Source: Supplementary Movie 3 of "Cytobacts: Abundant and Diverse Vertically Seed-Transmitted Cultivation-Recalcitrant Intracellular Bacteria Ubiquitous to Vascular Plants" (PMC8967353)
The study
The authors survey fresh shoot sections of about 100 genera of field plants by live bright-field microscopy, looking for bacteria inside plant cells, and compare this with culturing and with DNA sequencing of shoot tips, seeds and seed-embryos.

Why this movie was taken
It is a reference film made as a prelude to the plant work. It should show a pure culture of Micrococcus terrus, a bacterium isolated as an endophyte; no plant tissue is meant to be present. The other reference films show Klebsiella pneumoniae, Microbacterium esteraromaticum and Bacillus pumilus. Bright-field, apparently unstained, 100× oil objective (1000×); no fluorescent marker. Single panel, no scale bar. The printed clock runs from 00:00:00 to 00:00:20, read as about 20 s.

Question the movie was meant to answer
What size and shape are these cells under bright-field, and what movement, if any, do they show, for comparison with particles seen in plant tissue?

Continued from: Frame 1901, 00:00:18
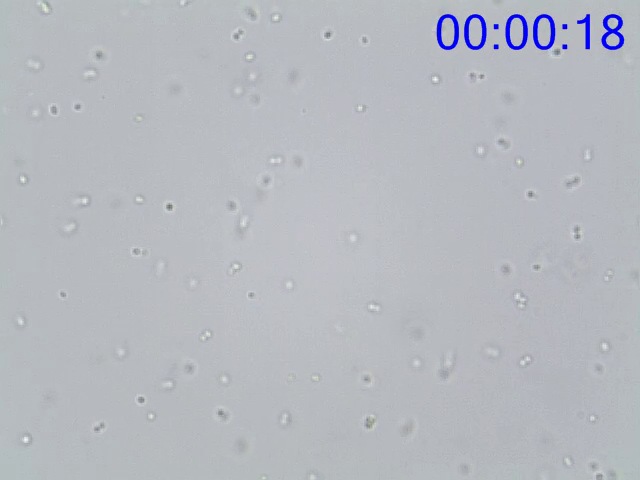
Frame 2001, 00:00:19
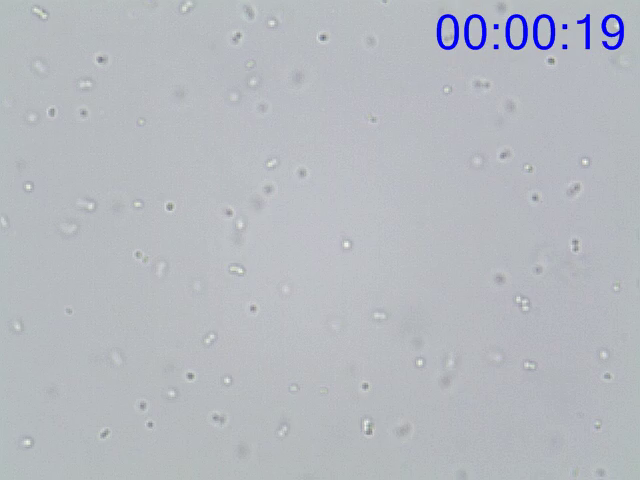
Thermal rotation continues to turn joined daughters through very different views. Left of centre, the tilted body that is really the compact group of three or four cocci shrinks to small dark and bright dots by mid-interval, as unstained cells do near best focus, then returns late as a bright, nearly level body with only a weak notch. In that final view it could be mistaken for a short rod or a simple pair. At right, an upright pair ends as a round, single-looking bright coccus, while a dark body in the lower left-centre shows its two lobes more clearly. These changes run in both directions, as tumbling and refocusing would, and give no sign of division.

The upper-centre pair tilts but hardly drifts, while its dark neighbour moves down the field by more than one diameter, strengthening the chance-neighbour reading. The compact group beside the loose cluster keeps its lobes together.

Several cells shift by about two diameters, but the dark coccus in the left half barely moves. This unevenness suits weak flow plus diffusion; no cell makes a directed run.

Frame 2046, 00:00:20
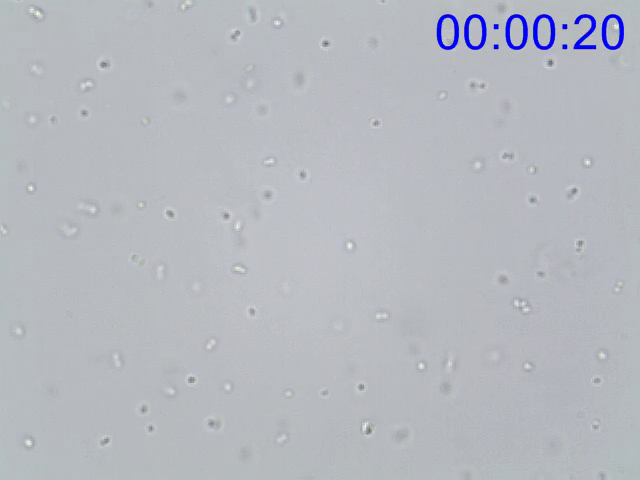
The cocci end the film as they began it, turned by thermal collisions with their daughters still joined. A tilted dark pair at upper right swings gradually to level, and at the far right edge a single-looking bright coccus opens into an upright pair, while the bright pair below the compact group closes to a round spot, probably end-on. In the upper right-centre, a faint, uneven body becomes one crisp dark spot in the first half of the interval. It appears to be the pair that showed two lobes near 13 s, so even this clean round profile is probably two cocci seen end-on. The compact group keeps its lobes.

Most cells move less than one diameter, mostly down the field but some sideways, with no directed run.

Across the film, these cells are rounded singles, pairs and a few larger groups, moved by diffusion and weak flow. This fits a bacterium without flagella but cannot prove their absence. Dead cocci should jitter similarly, so such motion in plant particles would not by itself show life or identity. Absolute size stays without a direct measure.

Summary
What should be pure *Micrococcus terrus* behaves as a passive suspension. Thick walls should keep each coccus rigid, and daughters probably stay joined by shared wall after division, giving pairs and larger groups. Thermal collisions shift and turn these units. From 0 to 2 s half of the cells moved less than about one diameter, and apparent singles opened into pairs. Growth and septation take far longer, and although the final snap between daughters takes only tens of milliseconds in *Micrococcus luteus* (PMC4999543), these openings were mostly gradual and often reversed, as tumbling predicts. At about 5 s nearly all cells faded together as focus reached one glass surface; at about 11 s it reached a second with different specks, so the cells float between two surfaces. Groups of three or four became readable from 9 s; two could be followed, blurred and sharp, to the end without breaking. In some views they pass for pairs. From about 7 s a weak, uneven flow carried most cells the same way, about seven diameters between 10 and 20 s, past fixed marks on the glass. No division, separation or directed run was seen.

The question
The movie answers partly. Shape is clear: rounded cocci as singles, frequent two-lobed pairs and a few groups of three or four (0, 10, 12 and 20 s). Occasional rod-like outlines are mostly tilted or defocused pairs or groups. Movement is fairly clear: jitter, tumbling and passive drift. No tracked cell kept a straight course faster than about five diameters per second for half a second. This fits a genus described as non-motile (PMC9697426 for a relative), but 20 s cannot exclude rare motility. Size has no direct answer: there is no scale bar, and apparent diameter changes with focus; the jitter suggests roughly 1 to 1.5 µm. Identity rests on the background. Earlier work in banana reported that particle motion fell or stopped on fixation or staining and took it as a hint of bacteria (PMC4038436), but dead cocci free in water should still jitter, so shape and jitter alone would not identify plant particles as living *Micrococcus*.

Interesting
1. Joined cocci form compact groups, a bent row and a straight three-cell chain (10–12 s). Division planes may vary, sisters may stay hinged into irregular clusters as in *M. luteus* (PMC4999543), or sticky walls may rejoin cells. Attachment is fairly certain; its cause is not. Time-lapse of growing cells with a fluorescent wall label would show septum order, and mixing two differently labelled cultures would test sticking.

2. Thermal jitter may gauge size without a scale bar. Mean squared displacement grows in proportion to time, at a rate that in water suits cocci of about 1.1–1.5 µm, depending on how far pairing and nearby glass slow them. In two companion reference films, smaller short rods jittered more and longer rods less, the expected order if magnification is the same. I am moderately sure; it assumes a true clock. A calibrated chamber with beads and killed cells as controls would test it.

3. Few cells lie in either glass plane (5 and 11 s), and most drift freely, so adhesion to glass may be weak. I am unsure: contact time is unknown, and the loose cluster may be bacterial. Counting cells retained after timed settling and rinsing, on glass and plant wall material, would test it.

